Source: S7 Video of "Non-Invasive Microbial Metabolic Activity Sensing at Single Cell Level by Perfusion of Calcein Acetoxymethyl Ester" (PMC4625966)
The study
The authors grow wild-type Corynebacterium glutamicum as single-layer microcolonies in 1 µm high microfluidic chambers, perfuse them continuously with calcein acetoxymethyl ester (CAM), and follow metabolic activity in single cells by time-lapse microscopy.

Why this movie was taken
It follows one colony through an interruption in nutrient supply. Cells start in minimal medium CGXII with 4% glucose, are switched after about 3.7 h to depleted medium, and return to full medium at about 15.2 h. The video title and main text say iron was removed, but the caption body says carbon; iron is more likely, and the medium label printed at the top of the frames should be checked. Single panel: phase contrast (grey) with calcein fluorescence overlaid (blue). Cell esterases convert CAM to fluorescent calcein, so brightness reflects the balance of conversion and loss from the cell. Imaging interval 8 min; printed clock 0.0 to 22.4 h; scale bar 10 µm. Temperature 30 °C.

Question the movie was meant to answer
How do growth, division, shape and calcein signal of individual cells behave before, during and after the medium change, and do cells differ from one another?

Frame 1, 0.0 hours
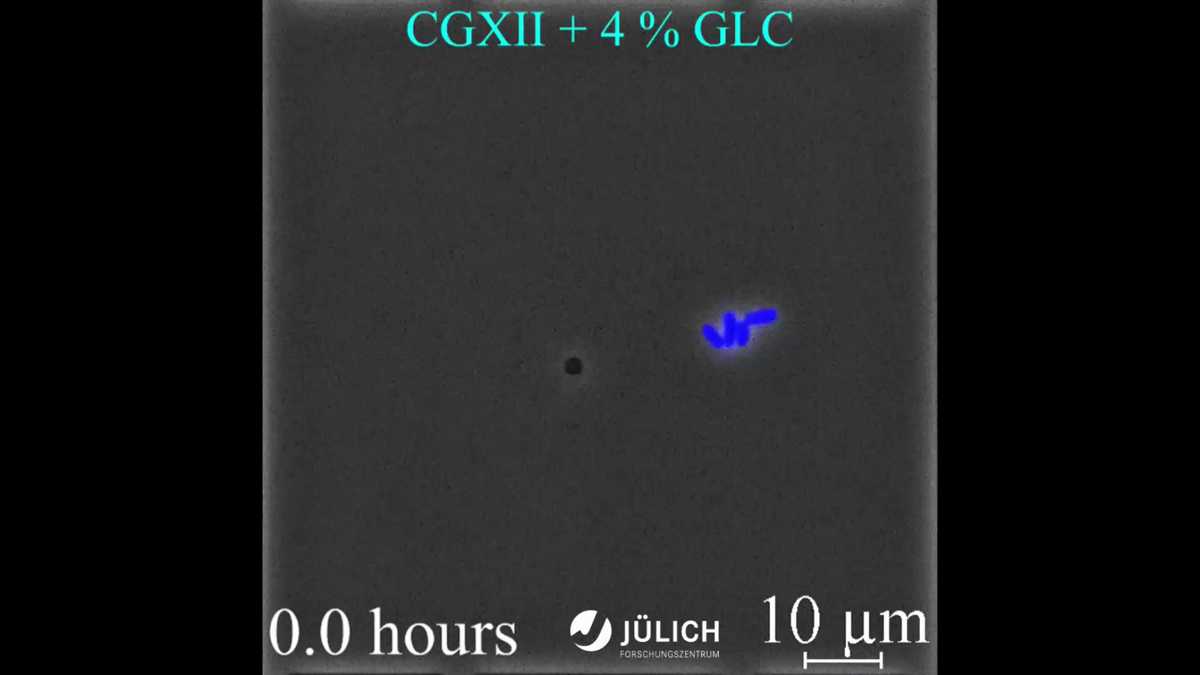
The system is a founding microcolony of *Corynebacterium glutamicum*, a non-motile rod that builds new wall at its poles, divides by a septum, and then "snaps" so that sister cells stay hinged at an angle. A mycolic-acid outer layer surrounds the cells and limits what enters. Uncharged CAM is known to cross this envelope; esterases inside then cut it to charged, fluorescent calcein, which leaves slowly or is exported. Each cell's brightness therefore reports uptake, hydrolysis, export and dilution by growth together, rather than metabolism alone.

The experiment will withdraw a nutrient, probably iron, and later restore it. Iron serves respiratory cytochromes and iron-sulfur enzymes such as aconitase, so cells could keep growing for a while on stored iron, whereas losing glucose should stop them quickly. Iron can also quench calcein, which could raise the signal without any change in esterase activity.

Now the cells are in full medium, as the printed label confirms. About four rods, roughly 4 µm long, touch at angles consistent with recent snapping divisions. All carry strong calcein signal, so each has an intact enough envelope and working esterases. The overlay looks nearly saturated, so small differences between cells may be hidden. Growth cannot be judged from one frame.

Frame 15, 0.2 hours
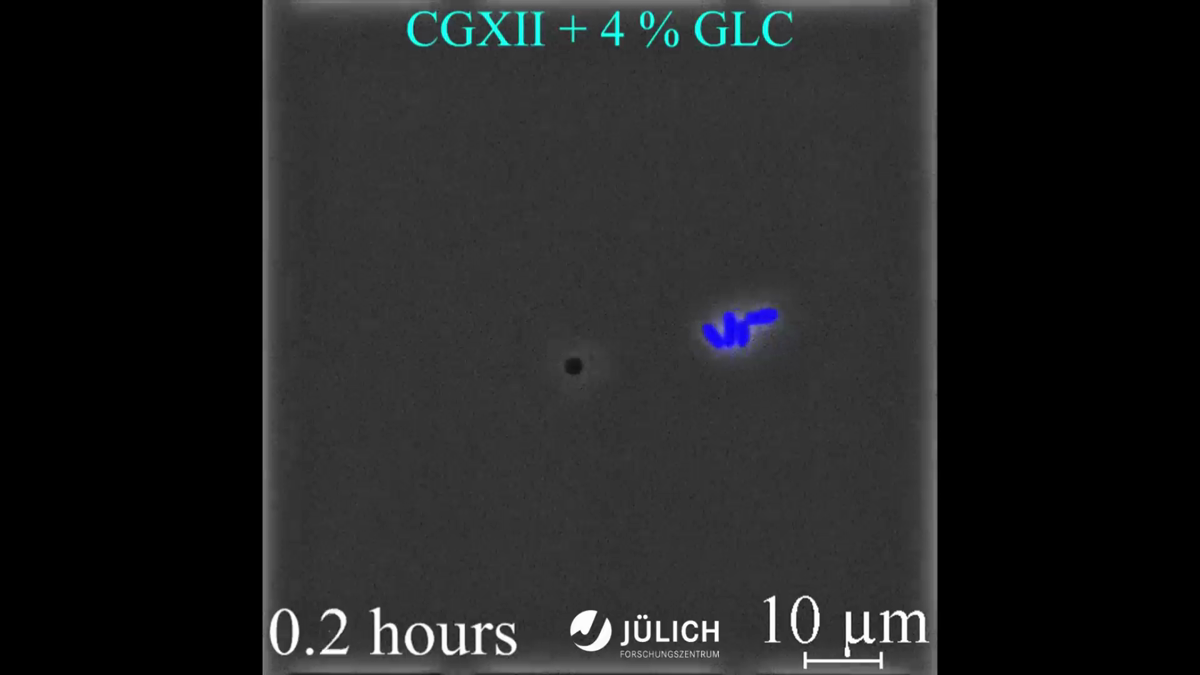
The four founding cells show no new division or snapping over this interval, and they keep their positions and hinge angles. That is expected: in other cultures, *C. glutamicum* on glucose minimal medium doubles in roughly one to two hours, so about ten minutes of polar wall growth would add only a few tenths of a micrometre to a 4 µm rod. Any such elongation is too small to separate here from frame-to-frame variation, so the cells may be growing, but the movie does not yet show it.

All four cells stay strongly calcein-positive under continuous CAM supply. They therefore still retain calcein, probably with ongoing hydrolysis offsetting export and dilution, though the near-saturated overlay could conceal a gradual rise or fall. Full medium is still flowing, so this is part of the pre-depletion baseline.

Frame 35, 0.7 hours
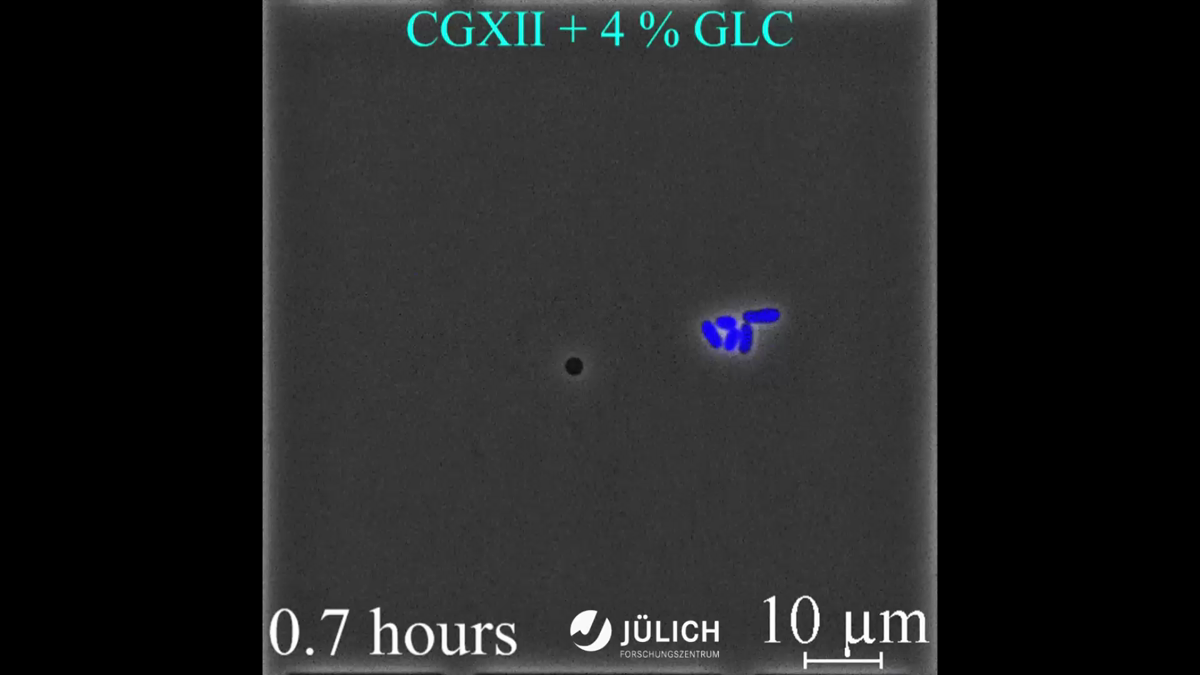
One of the four founders has completed division, the first direct proof that the colony is proliferating in full medium. The upright rod next to the cell at the colony's outer end stayed straight, at about 4.5 µm, until 0.6 h. By 0.7 h it was two rods of roughly 2.5 µm, one swung sharply over toward that neighbour. The abrupt bend within about one imaging interval fits V-snapping: in related actinobacteria, the septum seals first, then the outer wall tears on one side under mechanical stress and the other side acts as a hinge. The adjacent rod shifts slightly as well, probably pushed by the swing.

Both daughters stay strongly calcein-positive, so neither lost its contents in bulk, as expected if the septum had already separated two intact cytoplasms and each inherited calcein and esterases. The other three have not visibly divided, so the founders' cell cycles are not synchronised. The longest, at nearly 5 µm, may be next.

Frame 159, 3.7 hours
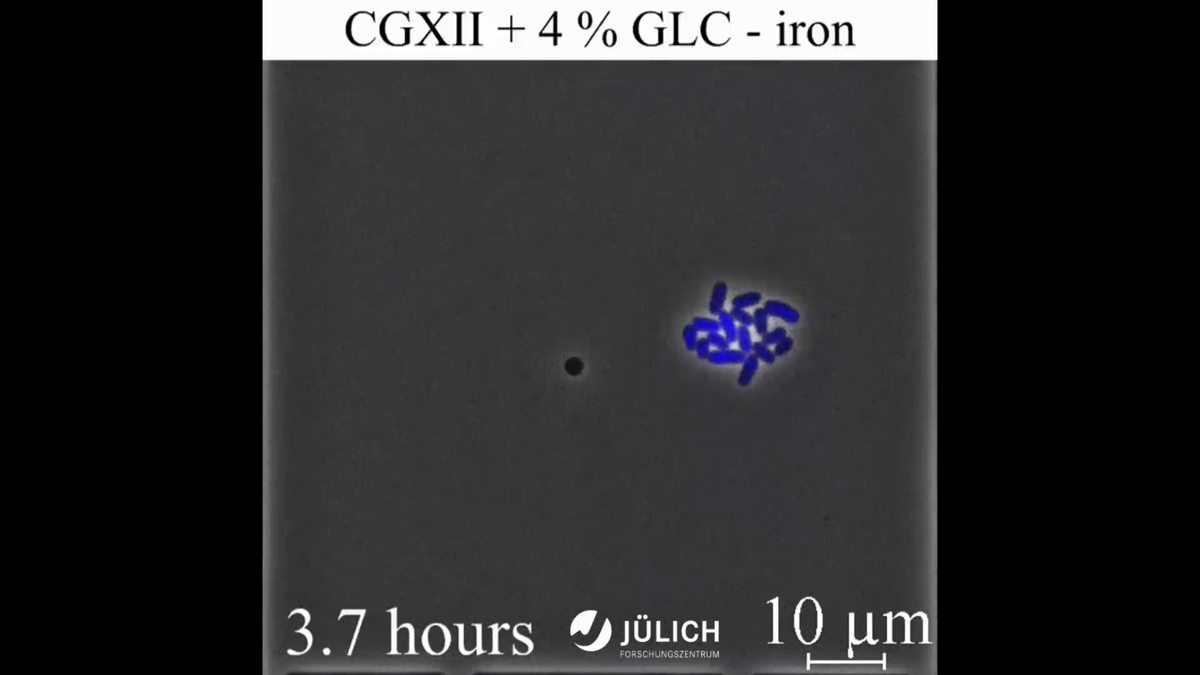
The colony is growing exponentially in full medium, and the printed label now settles that iron, not glucose, is being withdrawn. All four founders had divided by 1.6 h. The outer-end founder went first, by 1.1 h, so my guess that the longest would be next was wrong. A second round followed from about 2.7 h, with snapped sisters splaying outward. Five cells became roughly 17 in 3 h, a doubling time of about 1.7 h.

Meanwhile calcein fell in two steps and became uneven. Descendants of the two founders on the inner side were already dimmer by 1.6 h, while cells at the outer end and centre stayed brighter. Mean brightness then held until about 3.1 h although covered cell area grew about 1.5-fold, so hydrolysis kept pace with dilution, before falling again to about half its starting level. Because all this began in full medium, iron loss cannot explain it; the steps suggest changing dye supply or export on top of dilution. Similar brightness among relatives suggests inherited esterase, envelope or exporter differences, though position is confounded with lineage. Any iron effect must be judged against this falling baseline.

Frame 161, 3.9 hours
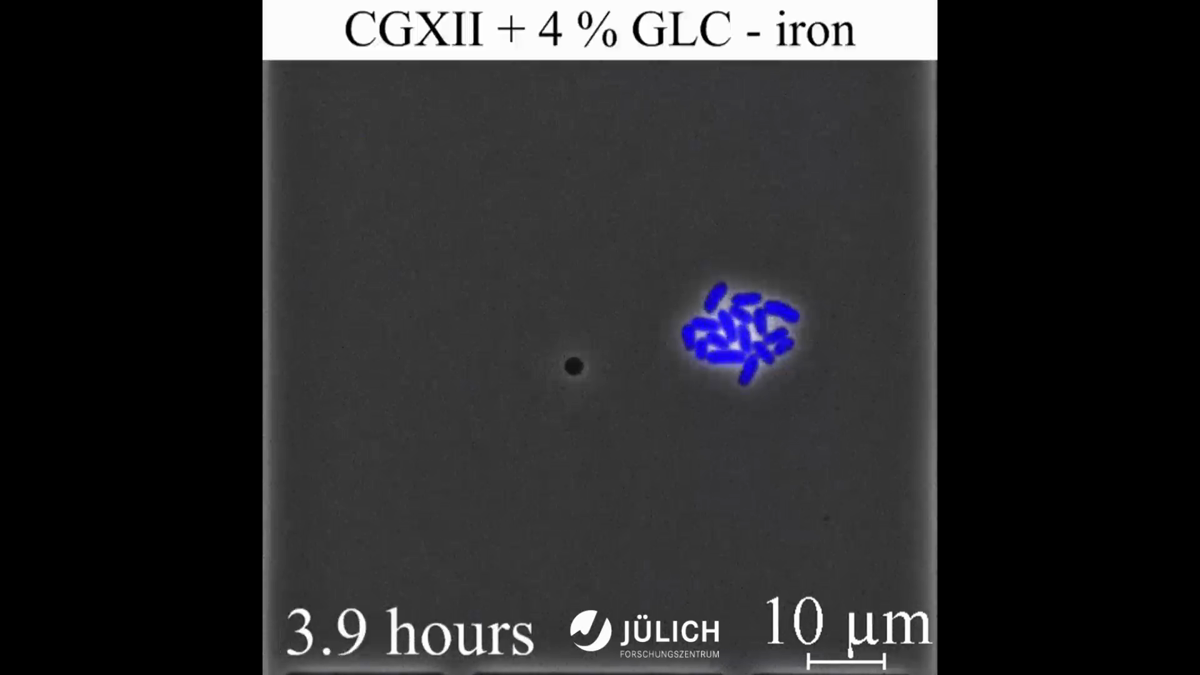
Within about 0.2 h of the switch, calcein fluorescence rises in the whole colony, most clearly in the formerly dim inner-side cells, which now look almost as bright as their neighbours. The overlay is again near saturation, so lineage differences may be hidden rather than gone.

Growth arrest cannot explain this: at a 1.7 h doubling time, dilution removes only about 8% of calcein in this interval. Iron starvation also seems too fast, since stored iron and existing enzymes should last longer, though a quick drop in quenching labile iron is possible. A rise shared by all cells points to a common cause, probably fresher or more concentrated CAM arriving with the new medium. CAM hydrolyses slowly in water, so ageing dye may also have contributed to the earlier decline, which I attributed mainly to dilution and perhaps export.

Cell number stays near 17 with no clear new division; the uppermost cell only tilts outward. It is too early to judge iron's effect on growth.

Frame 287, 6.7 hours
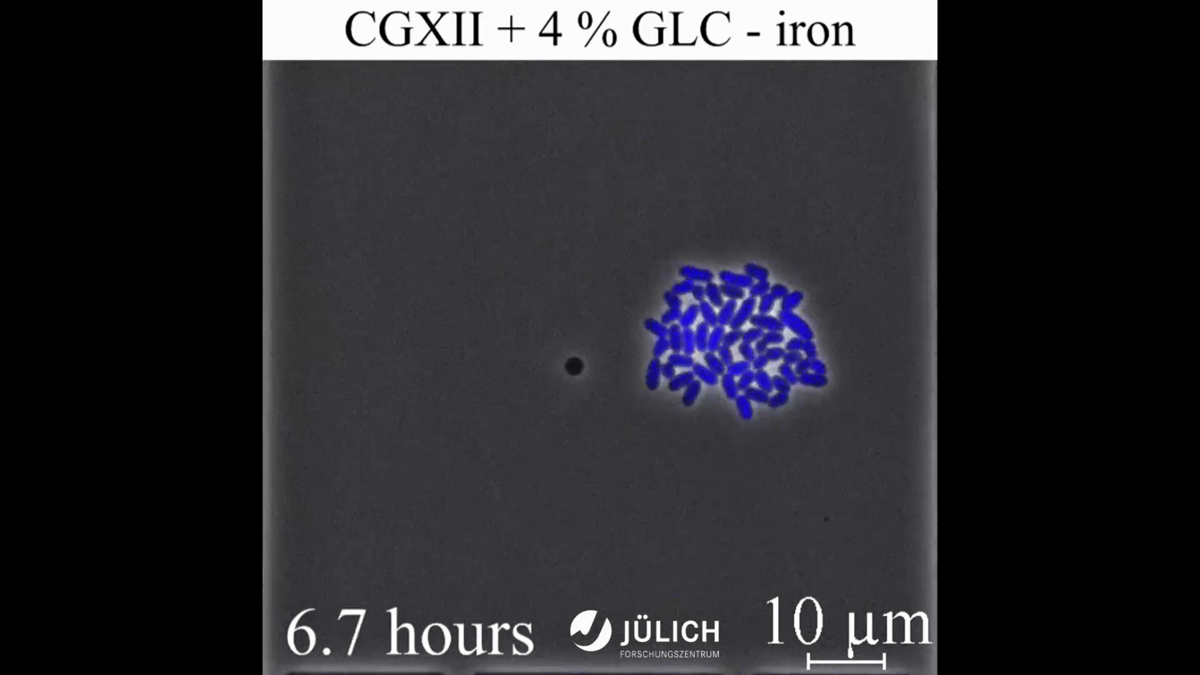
The colony keeps growing and dividing without supplied iron, from about 17 cells to roughly 55–60 in 2.8 h. Cells probably draw on stored iron and existing iron enzymes, shared out at each division. In other work, *C. glutamicum* lacking iron derepresses uptake genes through DtxR and spares iron proteins through RipA, but this movie cannot show either response. The colony's footprint nearly triples, but the area actually covered by cells rises only about 2.4-fold while cell number more than triples. Cells are therefore becoming shorter, from about 3 µm to 2.5 µm on average, so elongation may already be slowing while started cell cycles finish.

The calcein rise was brief: outer cells are dimmer by 4.3 h, then most of the colony, leaving some inner cells brighter. That weakens lost quenching as the cause of the rise and favours a CAM pulse at the switch. In the outer cells the first drop is too fast for dilution alone, suggesting export or a falling dye supply. From about 5 h the colony's mean holds nearly steady while the cells keep multiplying, so hydrolysis then roughly matches dilution and loss. Light from crowded neighbours may exaggerate inner brightness.

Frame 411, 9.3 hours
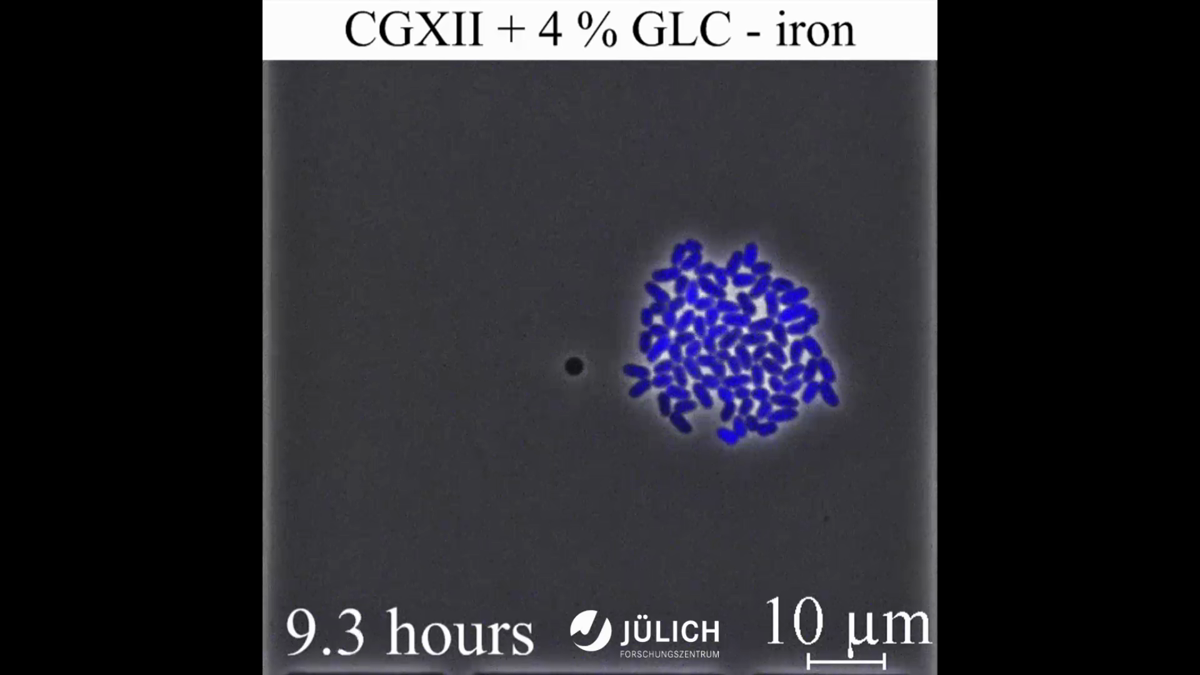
Growth is now slowing without iron, which supports the earlier hint. The colony goes from about 55–60 cells to roughly 90 in 2.6 h, an apparent doubling time near 4 h against about 1.7 h before. Its outline also expands less after 8.0 h than before, though packing makes area a rough proxy. Division has not stopped: rim cells still snap into V-shaped pairs, several by 7.6 h and another at the top by 9.3 h, and most cells stay short. Dilution of stored iron with each division probably now limits respiratory and iron-sulfur enzymes; crowding could contribute, but the colony is small and open to flow.

Calcein no longer falls uniformly. A cell at the lower rim becomes conspicuously bright after dividing, while a nearby rim pair dims by 8.9 h, so crowded-neighbour light or rim position alone cannot explain the differences. Unequal hydrolysis, permeability or export is likelier. Slower dilution should favour retention, so dim cells need not be less active.

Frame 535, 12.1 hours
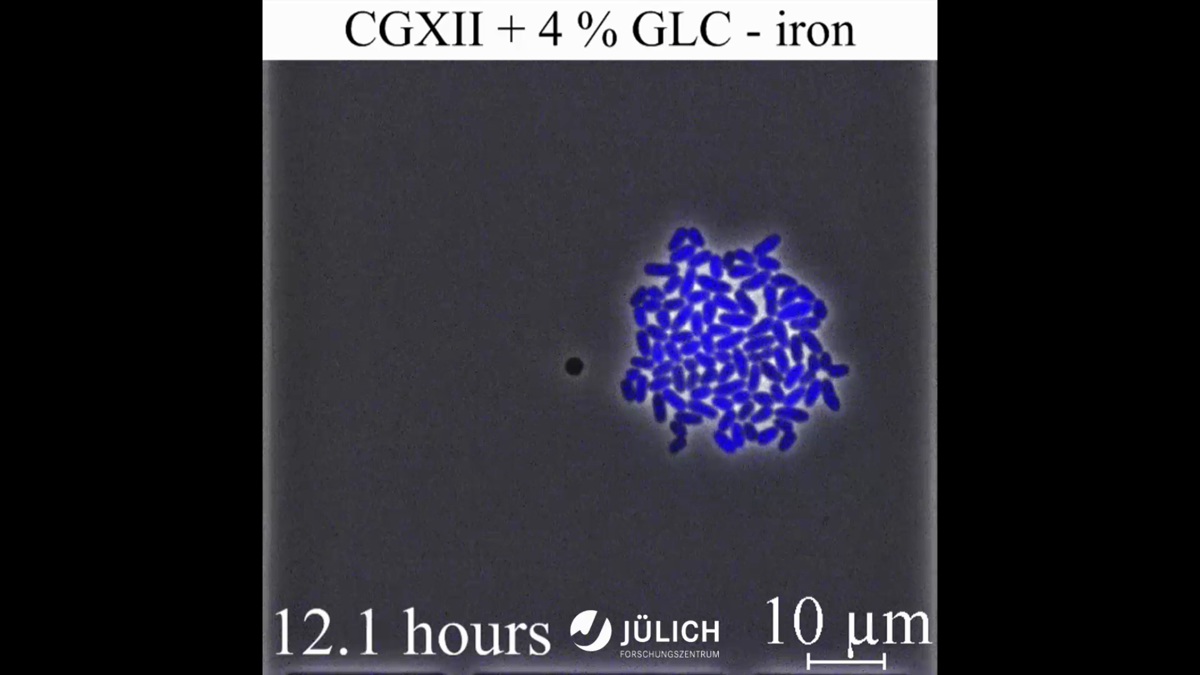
Growth without iron has now slowed to a fraction of its earlier rate, although the cells stay intact. The colony's footprint expands only about 20% in 2.8 h, an area doubling time near 10 h against about 4.5 h in the previous interval, and cell number rises only from about 90 to 100. Division is sporadic: rim cells at the lower edges snap or swing apart by about 10.8 h. The layout then barely changes until a few more pairs appear at the rim by 12.1 h. Probably some cells finish cycles already begun, while iron diluted by earlier divisions limits respiration and iron-dependent ribonucleotide or biosynthetic steps. The movie cannot say which.

Calcein instead recovers slightly, by a little under 10% on average, mostly in the interior. With so little growth, dilution is slight, so continued hydrolysis can accumulate product. Reduced energy-dependent export or lower quenching iron could also contribute, so brighter does not mean more active. The bright lower-rim cells stay bright, whereas the recently separated lower-left pair stays dim, so cell-to-cell differences persist for hours and are not just momentary division effects.

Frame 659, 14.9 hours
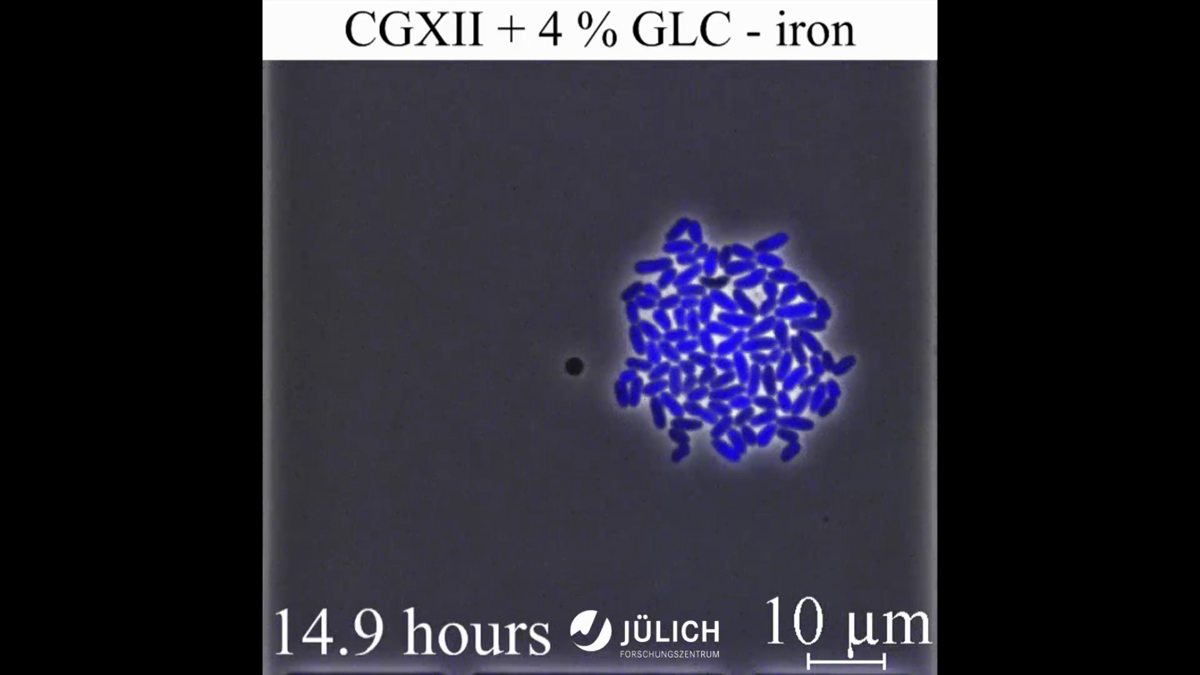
Growth slows further without iron but does not stop, and one cell has now abruptly lost its calcein. The footprint expands only about 12% in 2.8 h, an area doubling time of roughly 17 h against about 10 h before, so iron-dependent steps are becoming steadily more limiting. A rod on the lower right rim still divides and snaps into a tight pair by 13.1 h, and mean cell length creeps up, so a few cells elongate more than they divide.

The exceptional cell, in the upper interior, is as bright as its neighbours at 14.3 h, nearly dark by 14.4 h and still dark at 14.9 h, when it also looks slightly narrower and curved. Dilution cannot empty a non-dividing cell within one imaging interval; sudden membrane failure and probable death fit best, though a burst of export is possible. It keeps a phase-dark body, so the wall and much of its content remain. Adjacent cells stay bright, so iron loss alone does not explain it. This differs from the persistently dim rim pair, which retain signal. Elsewhere calcein is high and unchanging, as continued hydrolysis balanced by slow loss predicts.

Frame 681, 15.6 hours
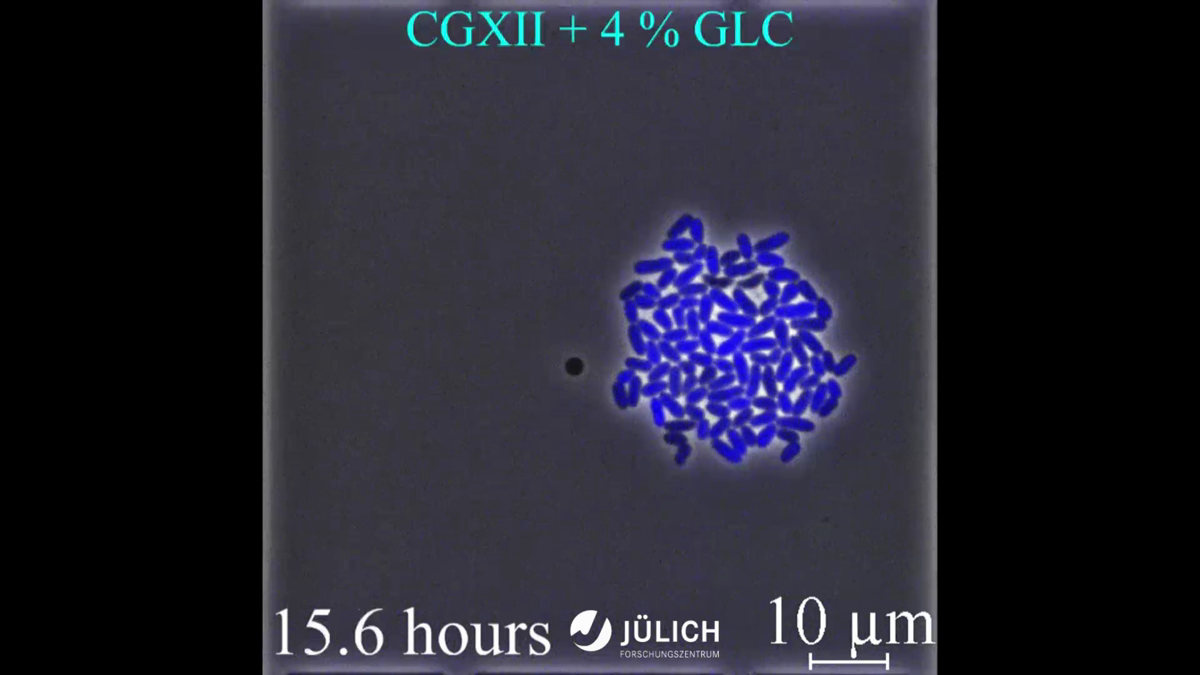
Iron has just been restored, but the colony shows no clear acceleration yet, which fits the time probably needed to take up iron and rebuild iron-dependent enzymes. A division at the upper rim had already begun to swing a short rod outward by 15.2 h, before the switch, so it reflects residual starved growth.

A second upper-interior cell, close to the first dark one, then loses most of its calcein. It is bright at 15.3 h, in the last image without iron, and dark, slimmer and still phase-dark at 15.6 h, in the first image of full medium. Membrane failure with lost turgor again fits best. The first loss came before iron returned, so starvation alone can cause collapse, but this one falls across the switch and resupply may have contributed. In other cultures, moving iron-starved *C. glutamicum* to iron-replete medium induces the SOS response and its prophage in some cells (PMC6173762); proximity also suggests shared ancestry or local damage.

One lower-left cell brightens, while the rim pair below it stays dim. Average calcein is otherwise almost unchanged, about 138 before and after on the overlay's 0–255 scale, so iron's return brings no strong immediate quenching.

